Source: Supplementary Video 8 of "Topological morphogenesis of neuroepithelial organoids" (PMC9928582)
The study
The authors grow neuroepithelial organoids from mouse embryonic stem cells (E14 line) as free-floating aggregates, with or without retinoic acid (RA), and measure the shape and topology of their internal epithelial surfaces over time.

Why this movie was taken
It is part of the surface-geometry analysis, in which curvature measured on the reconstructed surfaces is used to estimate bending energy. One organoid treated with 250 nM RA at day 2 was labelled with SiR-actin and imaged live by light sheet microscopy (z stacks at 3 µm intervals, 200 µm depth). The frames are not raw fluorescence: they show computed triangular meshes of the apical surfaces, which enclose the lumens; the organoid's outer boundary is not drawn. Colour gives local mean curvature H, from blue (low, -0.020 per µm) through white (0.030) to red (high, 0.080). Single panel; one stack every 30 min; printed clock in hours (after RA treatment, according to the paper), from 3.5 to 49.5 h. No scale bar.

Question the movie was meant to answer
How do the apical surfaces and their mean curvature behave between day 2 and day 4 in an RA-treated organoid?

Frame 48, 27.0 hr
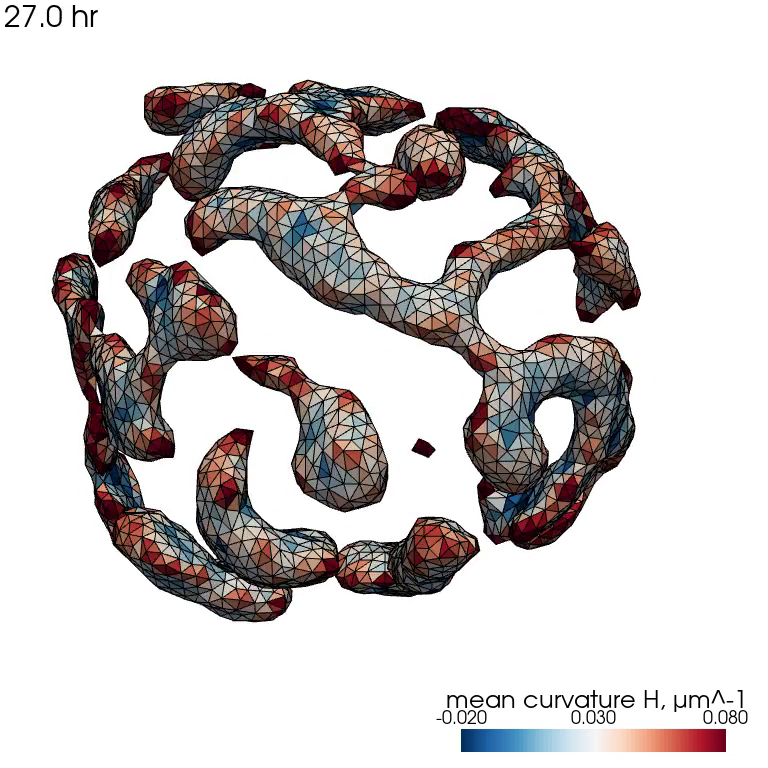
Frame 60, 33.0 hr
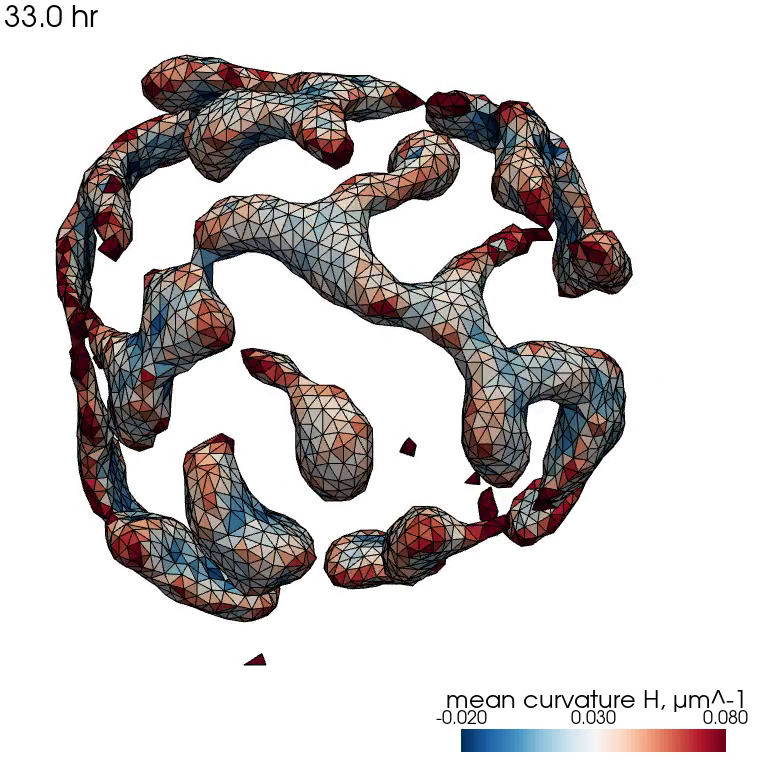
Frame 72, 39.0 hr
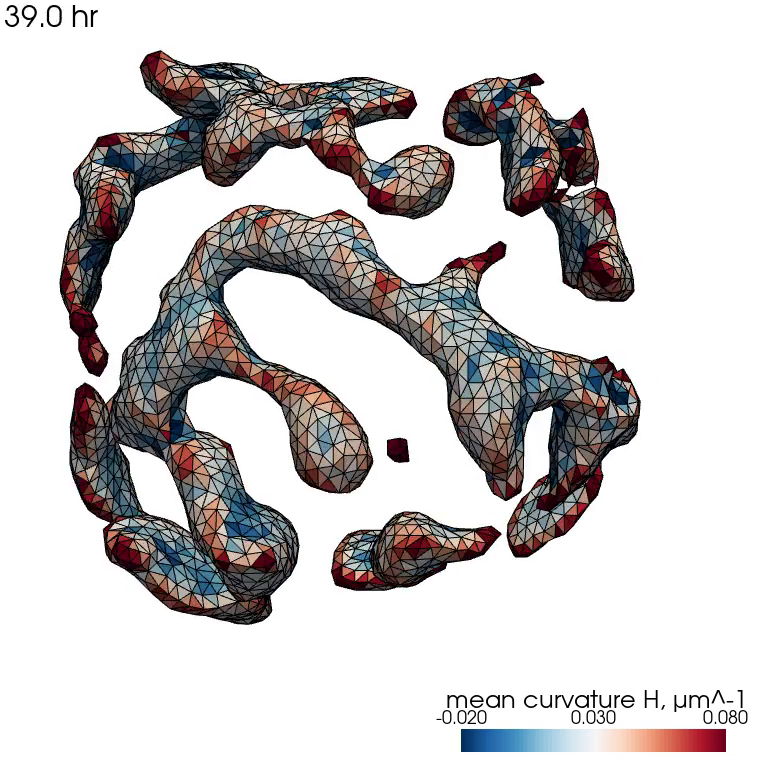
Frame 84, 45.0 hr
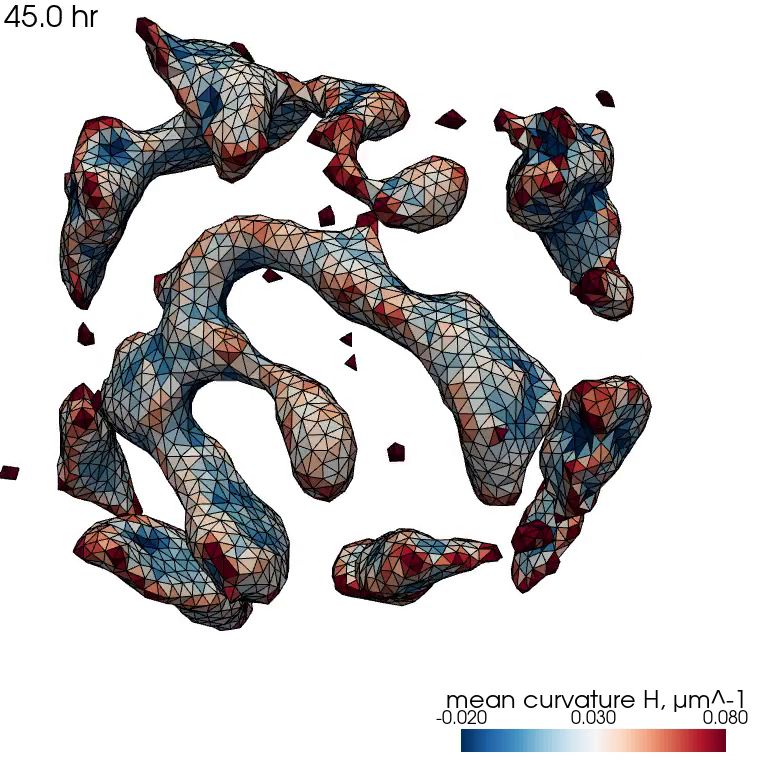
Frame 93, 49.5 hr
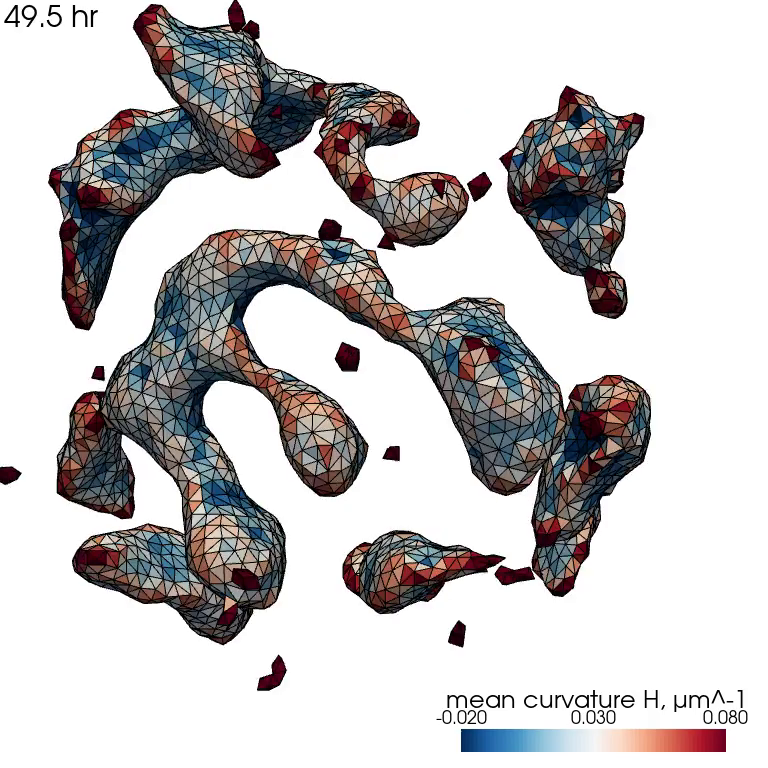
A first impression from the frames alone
Fusion in the centre while the peripheral belt fragments. Frames: at about 23-33 h the outer lumens form long arcs with few gaps. By 42-49.5 h the arcs are separate pieces with wide gaps, and one long arc has shortened into a compact, thicker lump. Over the same period the central hub gains lasting branches. The pieces become stouter as the gaps widen, which simple dimming would not readily give. Inference: two opposite topological trends may coexist, with outer lumens retracting or undergoing fission. A net lumen count would hide this. Depth-dependent signal loss is a serious confound.

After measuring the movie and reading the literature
Outer lumens drift apart; some gaps are dimming
In one retinoic-acid-treated mouse neural organoid the outer cavities end up as separate pieces, but only two of the four main gaps are empty of actin, and the central network lost two of five followed links while gaining two, so the idea of a fusing centre and a fragmenting edge does not hold.

The reader proposed that the centre of this retinoic-acid-treated organoid fuses while its outer belt fragments. The test that would decide it, a full 3D event count in several RA organoids imaged from both sides, cannot be run on these movies. The partial count that can be made speaks against it.

I aligned the mesh with the raw actin projection of the same organoid and followed five links of the central hub. Two were gained, two lost and one weakened. A branch to the upper right fell from 0.46 to 0.06 and the link to a knob from 0.39 to 0.04, on a scale where tissue is 0 and lumen 1. The mesh shows the branch breaking, rejoining and retracting. So connections are lost in the centre as well. Both values rise a little at the end, close to what never-fused neighbours reach.

At the rim the mesh pieces do separate. Of four main gaps, two are as dark as tissue and two keep actin (directions in projection coordinates). No neck is seen thinning at the dark gaps. The left pair never had clearly more actin between them than unfused neighbours; the top pair may once have touched.

Two ordinary causes fit. The organoid's projected area grew about 1.3-fold while absolute rim mesh area barely changed, so pieces are spread over a longer rim. Rim actin also fell from 0.86 to 0.50 of the central signal, and Methods use one global threshold per stack. Dimming frame 45 artificially gave rim coverage 0.35, near the real 0.37, but only 2 empty sectors against 8. Dimming is therefore part of the answer, not all, and the shares of growth and dimming are not separated. That depth causes the dimming is inference.

The untreated organoid's rim coverage also falls, 0.50 to 0.40, with weaker alignment.

The paper plots the net result. Lobule number rises again late under RA, and N - g rises late in RA and untreated organoids alike, although the text calls lobule number monotonically decreasing and counts net fusion. I found no passage on fission or position. Other organoid papers read here describe fusion; neural tube splitting is known in human embryo tails.

What is left is modest: in one organoid, two of five followed lumen links were lost after forming. Whether the lumen is truly cut, and by what, is untested.

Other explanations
Rival 1: peripheral fission opposing central fusion (as proposed), about 7%. For: 2 of 4 dark gaps, compact lump, and empty sectors beyond what simulated dimming gives. Against: 2 of 5 central links lost and only 2 gained; 2 of 4 rim gaps keep actin; no thinning neck seen in actin at either dark gap.
Rival 2: wholly segmentation or depth loss, about 10%. For: dimming test matches coverage; untreated rim coverage also falls. Against: 2 dark gaps at tissue level, empty-sector mismatch, losses in well-lit central links.
Rival 3: link loss anywhere in the network as tissue expands, with no centre/edge rule, about 5% as the sole cause but a likely contributor. For: 2 of 5 hub links lost. Against: does not explain rim dimming.
Rival 4: phototoxicity or cell death on the right side, about 3% as sole cause. For: bright puncta near the right rim and hub branch late. Against: no death marker; the top gap has few puncta.
Rotation or drift: one fixed flip, rotation and scale fits all sampled frames.

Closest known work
Nearest: PMC9928582 (source, opened). Same organoid; plots the net late rise in lobule number and N - g. Left as new: individual hub links seen to break in actin (2 of 5 followed, one organoid), with no centre/edge rule.
PMC12390842 (opened at passages): light-sheet brain organoids; lumen number rises, falls by fusion, then is stable; fusion counts, no lost links in the passages read.
PMC12238380 (opened at passages): lumen nucleation and fusion towards one lumen in other systems; no lumen fission in the passages found.
PMC12807866 (opened at passages): pressure, permeability and proliferation set lumen shape in pancreatic organoids, and development can be reversed; different tissue.
PMC11620743 (opened at passages): secondary neural tube splitting in fixed human embryos; shows neural lumens can split, not live.
PMC4401649 (abstract only): lumen collapse and contact resolution in vessel pruning; endothelial.

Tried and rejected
Centre fuses while edge fragments: rejected, centre links 2 gained, 2 lost, 1 weakened of 5. Pure dimming: rejected, empty sectors 2 simulated against 8 real. Pure fission at the rim: rejected, 2 of 4 gaps keep actin. 'Stouter pieces exclude dimming': not accepted, late outer actin is blurred and broad. The right-rim path test gave values above 1 early and its nodes were never linked in the mesh; the bottom test was 0.24 at frame 50 with nodes unlinked, so 0.16 means residual actin, not a proven lumen. Even the fused control was only 0.28 at frame 50, so mid-range values are not decisive. One link/dimming run returned no output and was repeated as checks. Links and gaps were chosen by eye; a full 3D count of events cannot be made from projections, and no opposite-side view exists.

